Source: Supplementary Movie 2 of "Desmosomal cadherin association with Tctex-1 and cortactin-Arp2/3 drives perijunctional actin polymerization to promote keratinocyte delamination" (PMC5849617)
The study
The authors work with primary normal human epidermal keratinocytes in culture. They introduce Dsg1 into undifferentiated cells, which do not yet make their own, and test what it does to the actin cytoskeleton, to cell-cell junctions and to cell behaviour.

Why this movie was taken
It is one of three laser-ablation movies, each showing a different condition. Here the cells express full-length Dsg1 (Dsg1-FL); the other two show cells with mCherry (control) or with a truncated Dsg1 (Dsg1-909). All cells also express E-cadherin-YFP, which labels cell-cell borders and is the only signal shown (white on black). Cells were kept in 1.2 mM calcium medium for 24 h before imaging. A two-photon laser cuts a labelled border. Images were taken at 1 frame per second, for 2 s before and 45 s after the cut. Single panel; no clock or scale bar is printed.

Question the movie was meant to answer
How do the labelled border and the cell vertices at its ends behave after the cut, and how fast, as a readout of tension at the junction?

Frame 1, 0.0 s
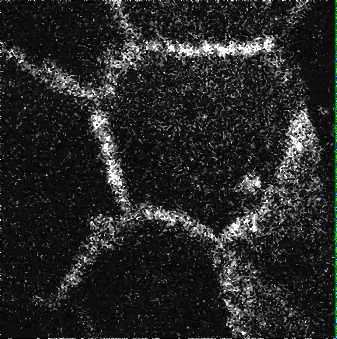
A sheet of human keratinocytes is holding together through adherens junctions, where E-cadherin on one cell binds E-cadherin on the next and connects through catenins to cortical actin. Myosin II pulling on that actin puts borders under tension, and at each vertex, where three or more cells meet, the pulls from the adjoining borders roughly balance. Cutting one border removes its pull, so its end vertices should spring apart; the initial speed reflects tension relative to viscous drag. These cells also carry full-length Dsg1, a desmosomal cadherin they would normally make only once they begin to differentiate, so the cut asks how tense junctions are when it is present.

For now the network is intact and uncut. E-cadherin-YFP outlines a central polygonal cell almost completely, with continuous borders meeting at distinct vertices. Its left and upper borders are nearly straight, which fits junctions under tension, while its lower border bows into it, suggesting unequal pressure or pull between neighbours. Shape alone cannot measure that force. On the right, the label spreads into a broad, diffuse band, probably membrane overlapping obliquely or a neighbour expressing more reporter. The bright patch inside the cell may be internalised E-cadherin or a membrane fold.

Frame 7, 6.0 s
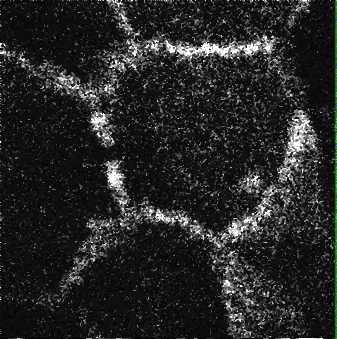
The laser has cut the left border of the central cell, and the junction barely recoils, so little stored tension appears to have been released. E-cadherin-YFP is lost from a short stretch near mid-border at 2 s, falling to background within one second. Over the next 4 s the two stumps stay aligned, and the end vertices separate by no more than about 1% of border length, which is within the measurement noise. A border under strong actomyosin pull should move fastest in these first seconds: in the matching mCherry and Dsg1-909 movies the vertices are already about 11% and 8% farther apart at 6 s.

Low contractility at this junction is the simplest reading, and Dsg1 may contribute, although this is one border per condition. High drag, or remaining cortex and desmosome-keratin links bearing the load, could also hold the vertices. The gap alone does not prove complete severing, since bleached E-cadherin-YFP would look similar at first; in pancreatic tumour cells about 40% of bleached junctional E-cadherin recovers, with a half-time near 40 s (PMC4728362). The other borders keep their shape, so no wider collapse follows.

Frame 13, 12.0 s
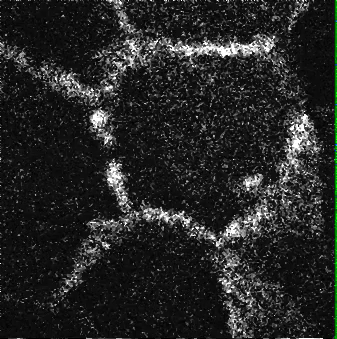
The cut junction stays nearly quiet mechanically: about 10 s after the label was lost, its vertices are at most about 2% of border length farther apart, at the edge of what can be resolved. The two E-cadherin-YFP stumps keep their alignment, and the gap is about as wide as at 6 s. By the same time after the cut the vertices had separated by about 23% in the mCherry movie and 15% in the Dsg1-909 movie, so the quiet start is not a limit of the method. It fits low tension in this border, but a small, slow outward creep may be beginning, so high drag or load still carried by intact cortex and desmosome-keratin links cannot be excluded.

The gap has not refilled either, so little labelled E-cadherin has diffused or been delivered into it. That fits slow turnover of junctional cadherin, but cannot separate a true cut from bleaching. The neighbouring borders hold their shape, with no sign that the cells are pulling the damaged site closed.

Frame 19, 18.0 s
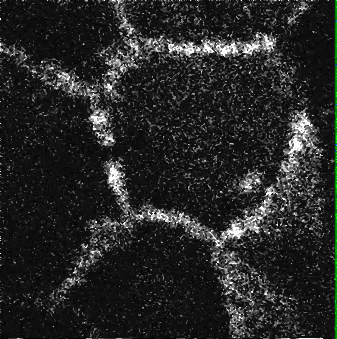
The cut junction is now creeping apart very slowly: about 16 s after the label was lost, its end vertices are roughly 3% of border length farther apart than before the cut. Most of this comes from the upper vertex, which has moved outward together with the neighbouring border that joins it. The two E-cadherin-YFP stumps are still aligned, the gap is not clearly wider, and the angles at the vertices and the bow of the lower border look unchanged. Release of a strongly tensed border should start fast and slow down; here movement followed a quiet first several seconds. That still favours a weakly tensed junction, and the slow part may be residual recoil through a viscous surrounding, gradual yielding of uncut cortex or desmosome-keratin links, or slow movement of the tissue itself.

The gap stays dark, so E-cadherin has not visibly re-entered it, and the neighbours show no sign of drawing the site closed. Any repair is either slower than this or does not involve the labelled cadherin.

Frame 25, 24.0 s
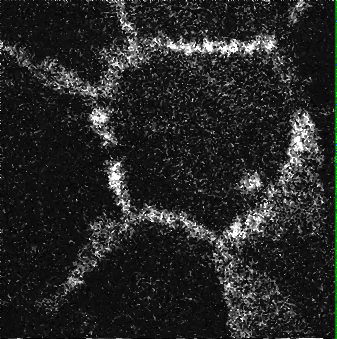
The cut junction keeps lengthening slowly: about 22 s after the label was lost, its end vertices are about 5% of border length farther apart, drifting at roughly 0.25% per second. The movement is not confined to the cut. The uncut top border and the lower right vertex have also begun to shift outward, so the central cell is enlarging slightly. This delayed, steady drift differs from the fast, decelerating recoil of a tensed border; it may be surrounding actomyosin slowly stretching a weak or still partly connected contact, or the cells spreading as a group.

The stump ends neither shorten nor visibly gather more E-cadherin, so the cadherin clusters beside the damage seem to stay anchored across the cell-cell contact, and the dark stretch still receives no detectable label. The patch inside the central cell has stayed in place, which argues against a freely moving endosome and fits a membrane fold or a tethered compartment better, though the movie cannot identify it.

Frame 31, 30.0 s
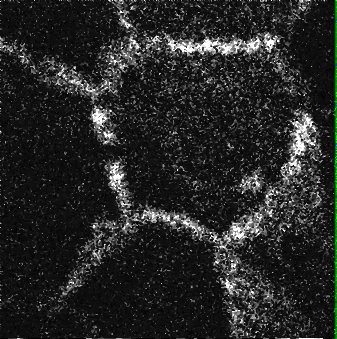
The slow separation continues: about 28 s after the label was lost, the end vertices are nearly 7% of border length farther apart, with the E-cadherin-YFP stumps still in line and the gap only marginally wider, if at all. Most of the added length therefore lies in the surviving contact between each stump end and its vertex, so the junction is being stretched or redistributed rather than torn open. The steady rate argues against a relaxing elastic recoil, which would be slowing by now, and fits low starting tension followed by gradual yielding.

The central cell keeps its full outline, with no shrinkage, rounding or retraction from its neighbours; its outlined area has instead grown by about 4%. The damage therefore has probably stayed local, without a large membrane breach or a strong wound-induced contraction, although E-cadherin alone cannot report membrane leakage or myosin activity. Oblique neighbouring borders have broadened slightly, so changing membrane tilt or focus may contribute to the apparent growth.

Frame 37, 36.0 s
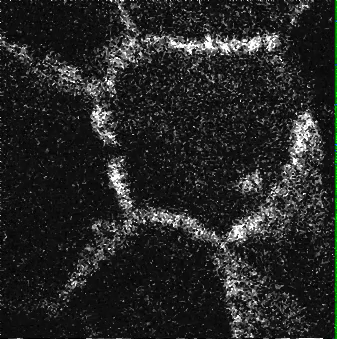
The junction goes on lengthening at about the same slow rate: about 34 s after the label was lost, its end vertices are about 8% of border length farther apart, while the E-cadherin-YFP stumps stay in line. The gap looks marginally narrower than at 30 s, but its edges flicker by that much from second to second, so this is not evidence of cadherin refilling it or of the cells pulling it closed. The top border and the lower right vertex keep shifting outward, so the drift still involves the whole central cell and not just the cut contact.

The still-dark gap means that little labelled E-cadherin has moved in from the adjoining stumps, as expected if most of it is held in adhesive clusters. Low initial tension remains the simplest reading of the quiet first seconds if the cut was complete, since a tense border would have released most of its movement then.

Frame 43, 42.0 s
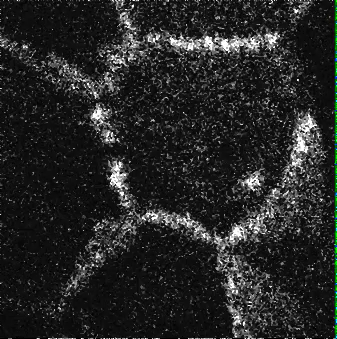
The slow drift has not stopped: about 40 s after the label was lost, the end vertices are about 9-10% of border length farther apart and still separating, while the E-cadherin-YFP stumps remain in line. The slight narrowing of the gap at 36 s has not continued, which supports reading it as flicker. The upper stump looks broken into clumps, but two brighter clusters have been visible there since soon after the cut, and their contrast varies from second to second, so there is no clear sign that the adhesion is coming apart from the cut end.

The junction has shown no resolvable fast recoil, only a later and nearly constant lengthening. If the cut was complete, the cortex was probably carrying little net tension here, which would fit Dsg1 lowering junctional tension. The mCherry and Dsg1-909 borders had separated by about 40% and 28% at this time, which agrees with that direction. One border per condition cannot establish it, and an actin label would help show whether the cortex was truly severed.

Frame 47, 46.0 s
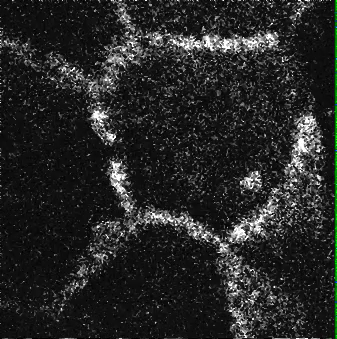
The junction ends the recording longer than it began, though it never sprang apart. About 44 s after the label was lost, its end vertices are about 10-11% of border length farther apart, and the dark gap is roughly 15-25% wider than just after the cut, which accounts for only a minority of the added length. The E-cadherin-YFP stumps remain in line. The upper stump still carries two bright clusters, joined more clearly in some seconds than others, so its adhesion has not detached from the neighbour. Away from the cut, the top border and the lower right vertex have moved outward and the central cell's outline encloses about 6% more area, while the internal patch stays nearly in place.

Over the whole movie, the cells did not visibly restore E-cadherin to the gap. If the cortex was fully cut, this border probably carried little net tension, consistent with Dsg1 lowering it. Incomplete severing remains possible, and attributing the effect to Dsg1 requires many cuts compared with mCherry and Dsg1-909 cells.

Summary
Keratinocytes in this sheet join through E-cadherin, which couples to actin; myosin pulling on that actin can tense a border, so severing it should let its end vertices spring apart. At 0 s, E-cadherin-YFP outlines an intact central cell. By 2 s the laser has removed label from a short stretch of one border. No fast recoil follows: the vertices are about 1% of border length farther apart at 6 s and 2% at 12 s, near the limit of detection.

A slow, nearly steady drift then emerges, at about 0.26% of border length per second: roughly 3% at 18 s, 5% at 24 s, 7% at 30 s, 8% at 36 s and 10-11% at 46 s. The gap widens only slightly and stays dark. The uncut top border and the lower right vertex also move outward, and the central cell's outlined area grows by about 6%, while the damaged contact holds together.

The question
Largely answered for this border. The vertices separate by at most about 2% in the first 10 s, when release of high tension should be fastest. The control movies show what recoil looks like: over the same period the mCherry vertices separate by about 2.5% of border length per second (23% by 12 s, about 43% at the end) and the Dsg1-909 vertices by about 1.5% per second (15%, then about 30%), both decelerating. The Dsg1-FL border therefore recoils much less, which fits low junctional tension if the cortex was fully cut. It also agrees with a review by the same field that links early Dsg1 expression to tension moving away from E-cadherin (PMC9171019). The late drift may be residual recoil, whole-cell spreading or a focus change. Incomplete severing could also leave the vertices still at first. There is no scale bar, so no absolute speed, and one border per condition cannot establish the effect of Dsg1.

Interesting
The separation starts late and does not slow down, unlike the controls. Gap width accounts for only about a fifth to a third of it, so the surviving contact lengthens as well. This could be viscous stretching of a still-connected cortex, but a nearly constant gap does not show an incomplete cut: in both controls the gap widens only modestly while the vertices move far. Confidence is high for the slow drift, low for its cause; an actin label and uncut controls would test it.

Uncut edges on opposite sides of the central cell move apart, which simple stage drift cannot explain, and borders of neighbouring cells join in. The lengthening is greater along the cut border (about 10%) than across the field in the same direction (about 5%). The cells may be relaxing or spreading after local damage; oblique neighbouring borders also broaden, so changing membrane tilt or focus may contribute. Confidence is high for the movement, low for the cause; z-stacks, a membrane marker and a myosin inhibitor would help.

The gap stays dark for about 44 s, regaining only about 2% of its lost label. In pancreatic tumour cells about 40% of bleached junctional E-cadherin recovers, with a half-time near 40 s (PMC4728362), so simple bleaching might have been expected to show more recovery. The contact membrane may be gone, or the cadherin may be held in unusually stable clusters. Confidence is high for the lack of recovery, low for the reason; low-power FRAP alongside ablation, with a membrane dye, would separate these.

